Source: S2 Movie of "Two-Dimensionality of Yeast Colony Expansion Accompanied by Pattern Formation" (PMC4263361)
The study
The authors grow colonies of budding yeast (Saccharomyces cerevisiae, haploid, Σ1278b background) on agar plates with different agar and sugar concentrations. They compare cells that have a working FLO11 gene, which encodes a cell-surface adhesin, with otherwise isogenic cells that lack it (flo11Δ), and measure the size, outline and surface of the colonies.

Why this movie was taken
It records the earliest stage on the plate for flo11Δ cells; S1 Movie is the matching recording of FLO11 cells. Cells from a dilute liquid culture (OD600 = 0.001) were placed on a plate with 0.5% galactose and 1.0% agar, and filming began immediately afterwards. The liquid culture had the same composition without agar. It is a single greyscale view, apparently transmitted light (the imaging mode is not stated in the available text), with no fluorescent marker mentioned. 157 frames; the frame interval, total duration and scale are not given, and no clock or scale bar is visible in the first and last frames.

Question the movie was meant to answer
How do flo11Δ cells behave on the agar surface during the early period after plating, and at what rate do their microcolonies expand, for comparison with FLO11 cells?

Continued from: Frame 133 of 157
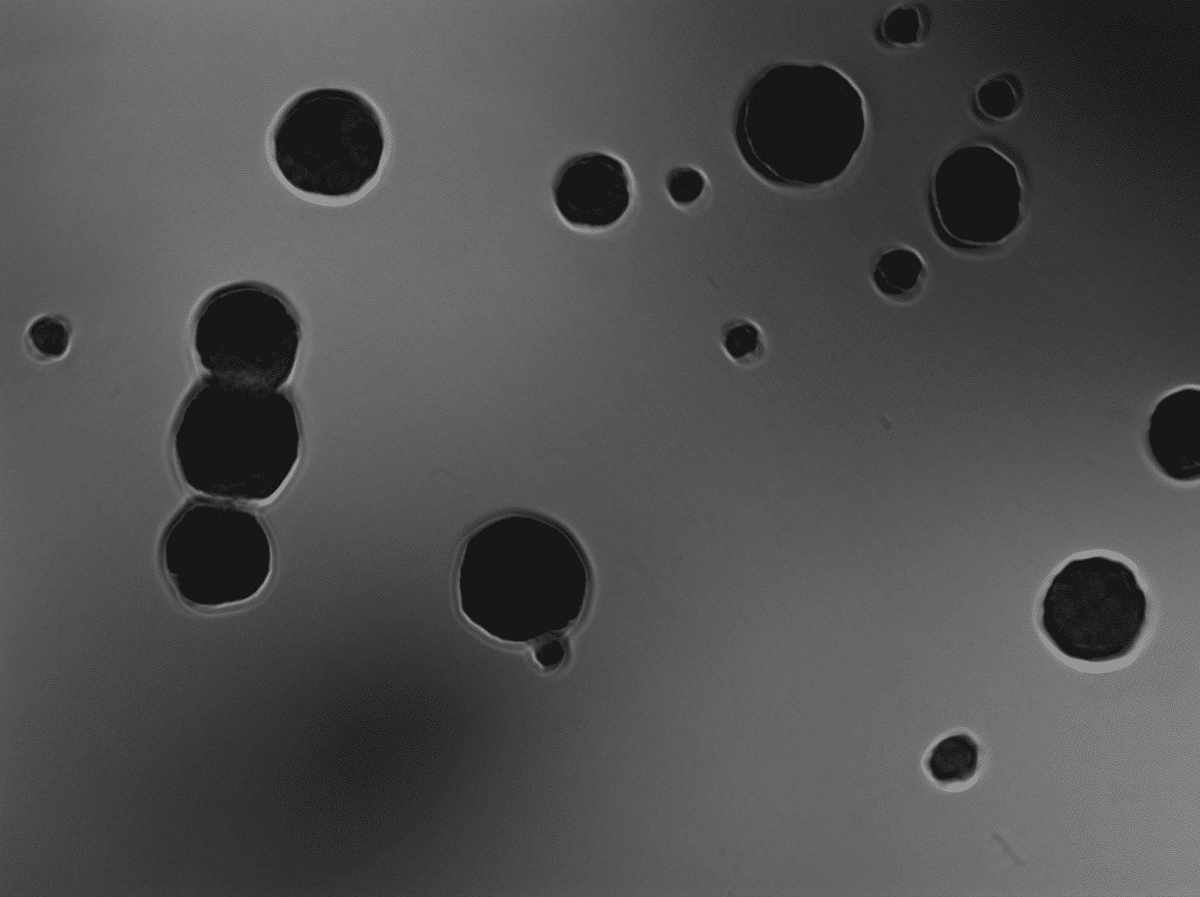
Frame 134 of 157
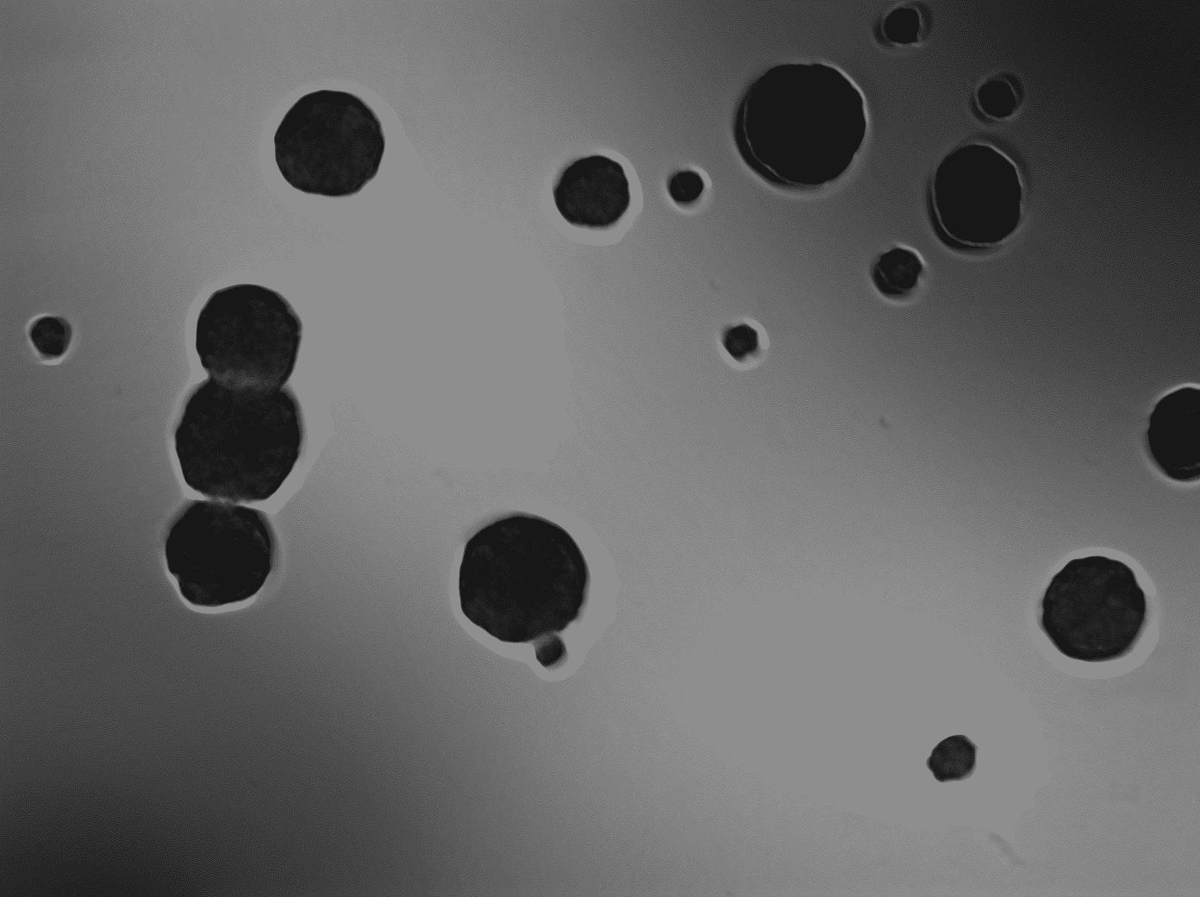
The flo11Δ microcolonies show no measurable growth over this single frame, as expected when a doubling takes about 18 frames, and no colony slides or sheds cells. The field brightens abruptly, so the paler interiors and broad flat margins are optical, not thinning colonies or spreading water.

The extra light does help at the contacts. Between the upper and middle colonies of the left-hand row, and between the lower-centre colony and its small neighbour, the junction stays paler than the colonies either side. The middle and lowest colonies are still separated by a mostly pale line. These bridges are therefore probably joined menisci or a thin layer of cells, which makes heavy stacking at the fronts, one option I raised at frame 133, less likely, although a curved water surface could also lighten a neck. Whether cells have mixed remains unresolved.

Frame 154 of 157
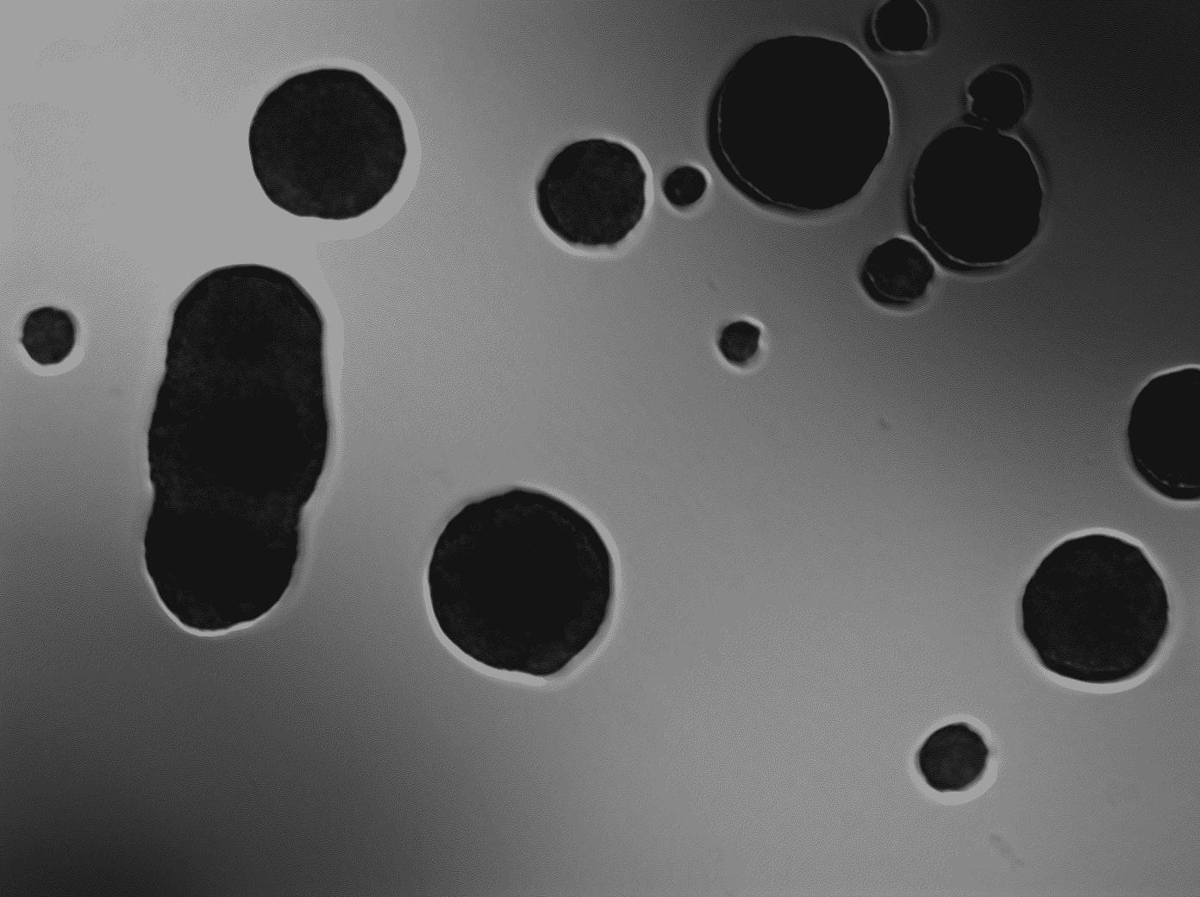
The isolated flo11Δ microcolonies keep doubling in footprint about every 20 frames, and separate clones are now fusing into shared colonies. Isolated large and mid-sized groups widen 1.4–1.45-fold, and the small far-left group does the same, so crowding has no visible cost for them.

In the left-hand row, necks broaden and pale junctions darken progressively, first between the upper and middle colonies, then between the middle and lowest. Cells are therefore probably filling and thickening the contacts. The row widens about 1.4–1.5-fold but lengthens only about 1.15-fold, as expected if growth blocked at the fronts partly escapes sideways, probably helped by capillary smoothing. Its total footprint gains about 1.75–1.8-fold while isolated colonies double, so escape is incomplete: some growth is probably going into height, or division near the contacts has slowed.

The lower-centre colony advances around its small neighbour, which stays put and survives only as a slight corner in the outline. At upper right, the formerly elongated colony bridges to the small group above it and nearly touches the one below.

Two small groups in the centre widen only about 1.2-fold, suggesting persistently slow clones. No cells visibly leave.

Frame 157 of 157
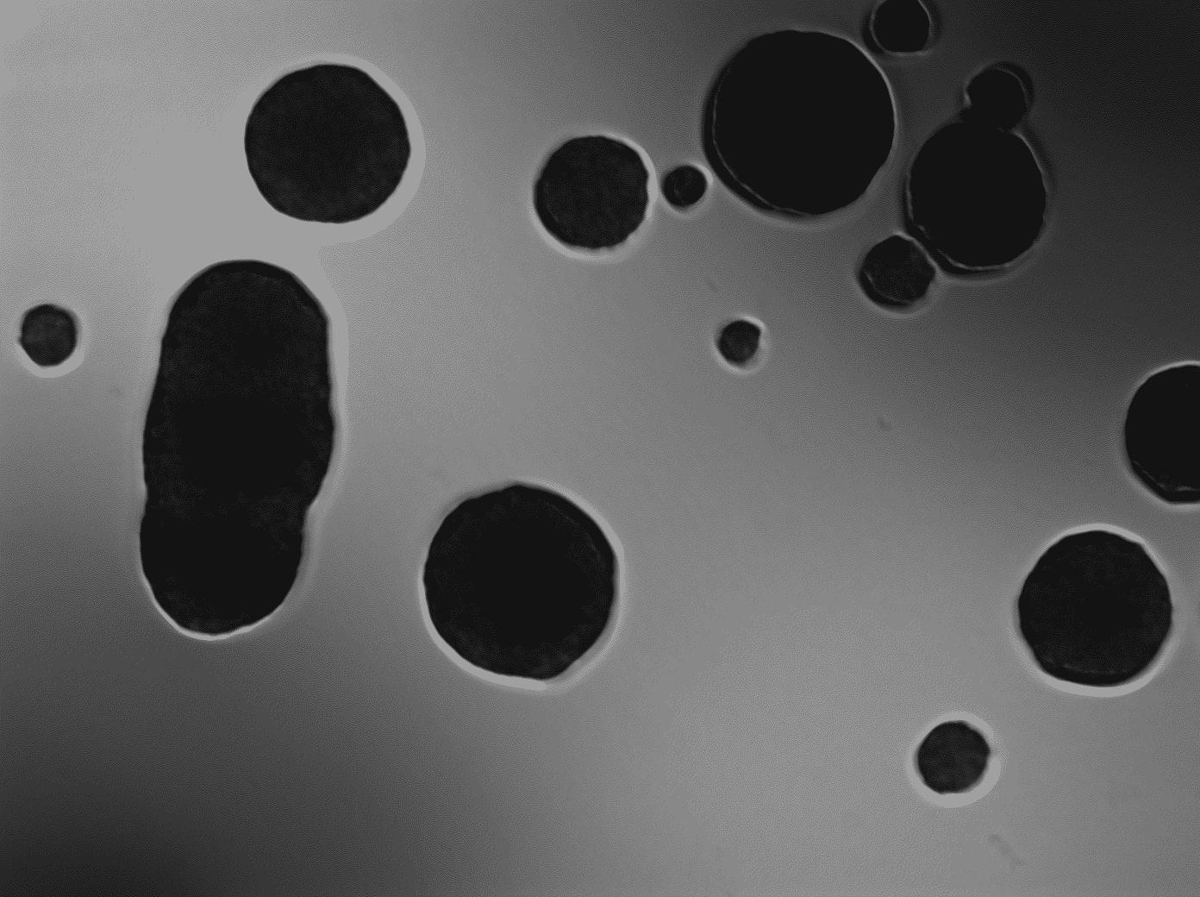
The isolated flo11Δ colonies are still growing at their earlier pace as the movie ends. Over three frames the large ones widen by about 5% on all sides, as a 20-frame footprint doubling predicts. The fused left-hand row widens about 6–7% but lengthens only about 2%, and its upper flank straightens, which fits growth escaping sideways where fronts are blocked, probably aided by capillary smoothing. Its footprint again gains slightly less than that of isolated colonies, about 9% against 10–11%, so contact probably costs the row some outward spread.

At upper right, the pale gap between the formerly elongated colony and the small group above fills into a broader dark neck, while a line still separates the group below. The two small central groups gain only about half as much footprint as the large colonies, consistent with slow clones.

Overall, Flo11 is not needed to stay in place, cohere or spread near-exponentially at this stage. Sustained footprint doubling suggests that thickness isn't absorbing much of the growth in isolated colonies, though height is unseen. An absolute rate needs the frame interval.

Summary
The flo11Δ yeast cannot crawl, so colonies spread only as daughters bud and push neighbours outward over agar that supplies sugar and water. Between frames 1 and 2 several cells shifted, probably in draining culture liquid, then settled. Growth probably began by frame 8 and was clear in most founders by frame 14, so any lag was short. By frame 26 most were compact groups of a few cells.

From then to frame 157 the footprints of most groups kept doubling, so edges advanced faster as colonies grew. The largest widened roughly 3.5-fold from frame 26 to 88 and again from 88 to 157, a doubling about every 17 and then 19 frames, reaching about 20 at the end. That hints at slight slowing or stacking, within edge error. Such growth suggests division throughout the colony rather than only at its rim.

Ragged outlines became round between frames 88 and 127. From about frame 125 the left-hand colonies met, and by 157 they had fused into one, which spread slightly less than isolated colonies. No cells visibly left their groups.

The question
Frames 1–26 show flo11Δ cells settling and budding in place. Frames 26–157 show them staying cohesive, so Flo11 is not required for either under these conditions. Expansion of the large, isolated colonies is close to exponential in area, doubling about every 17–20 frames (compare frames 26, 88, 127 and 157); three small clones take about 25–30 frames or longer.

FLO11 cells in S1 look much the same at this stage. They too drift at first and settle by about frame 8, and their large colonies double about every 17–20 frames from 26 to 88 and 18–20 from 88 on. If both movies share a frame interval, Flo11 makes no clear difference to early expansion; a small difference could be hidden by one field of each strain.

An absolute rate needs the frame interval, and absolute edge speed also needs the scale. Height is unseen, so footprint may underestimate cell number, and dark optical rims add error for the upper-right colonies.

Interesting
1. Some clones are persistently slow. Two small central groups were larger than the far-left one at frame 26 but smaller by frame 157, so lag alone cannot explain the reversal. At least one FLO11 clone in S1 is similarly slow, so loss of Flo11 is not needed for it. Respiratory-deficient (petite) cells, old founders or weak GAL expression are possible. I am confident of the slowness, not its cause. Pick and regrow the clones, test them on glycerol, and image a GAL reporter.

2. Colonies round up without Flo11, and the fused row widens more than it lengthens (frames 134–157). Its footprint grew about 1.75–1.8-fold from 134 to 154, while isolated colonies doubled. Blocked growth may partly escape sideways, with capillary tension smoothing edges, and partly go into height or be lost. I am confident of the measurements, moderately so of the mechanism. Vary humidity and agar stiffness, and measure colony height with individually labelled cells.

3. Clones fuse with no visible lasting boundary, and the lower-centre colony engulfs a small neighbour. FLO11 colonies in S1 also bridge and broaden their necks. Fusion could mix lineages or leave hidden sectors; I cannot tell which. Mix two fluorescent strains and image the contacts by confocal microscopy, with and without FLO11.

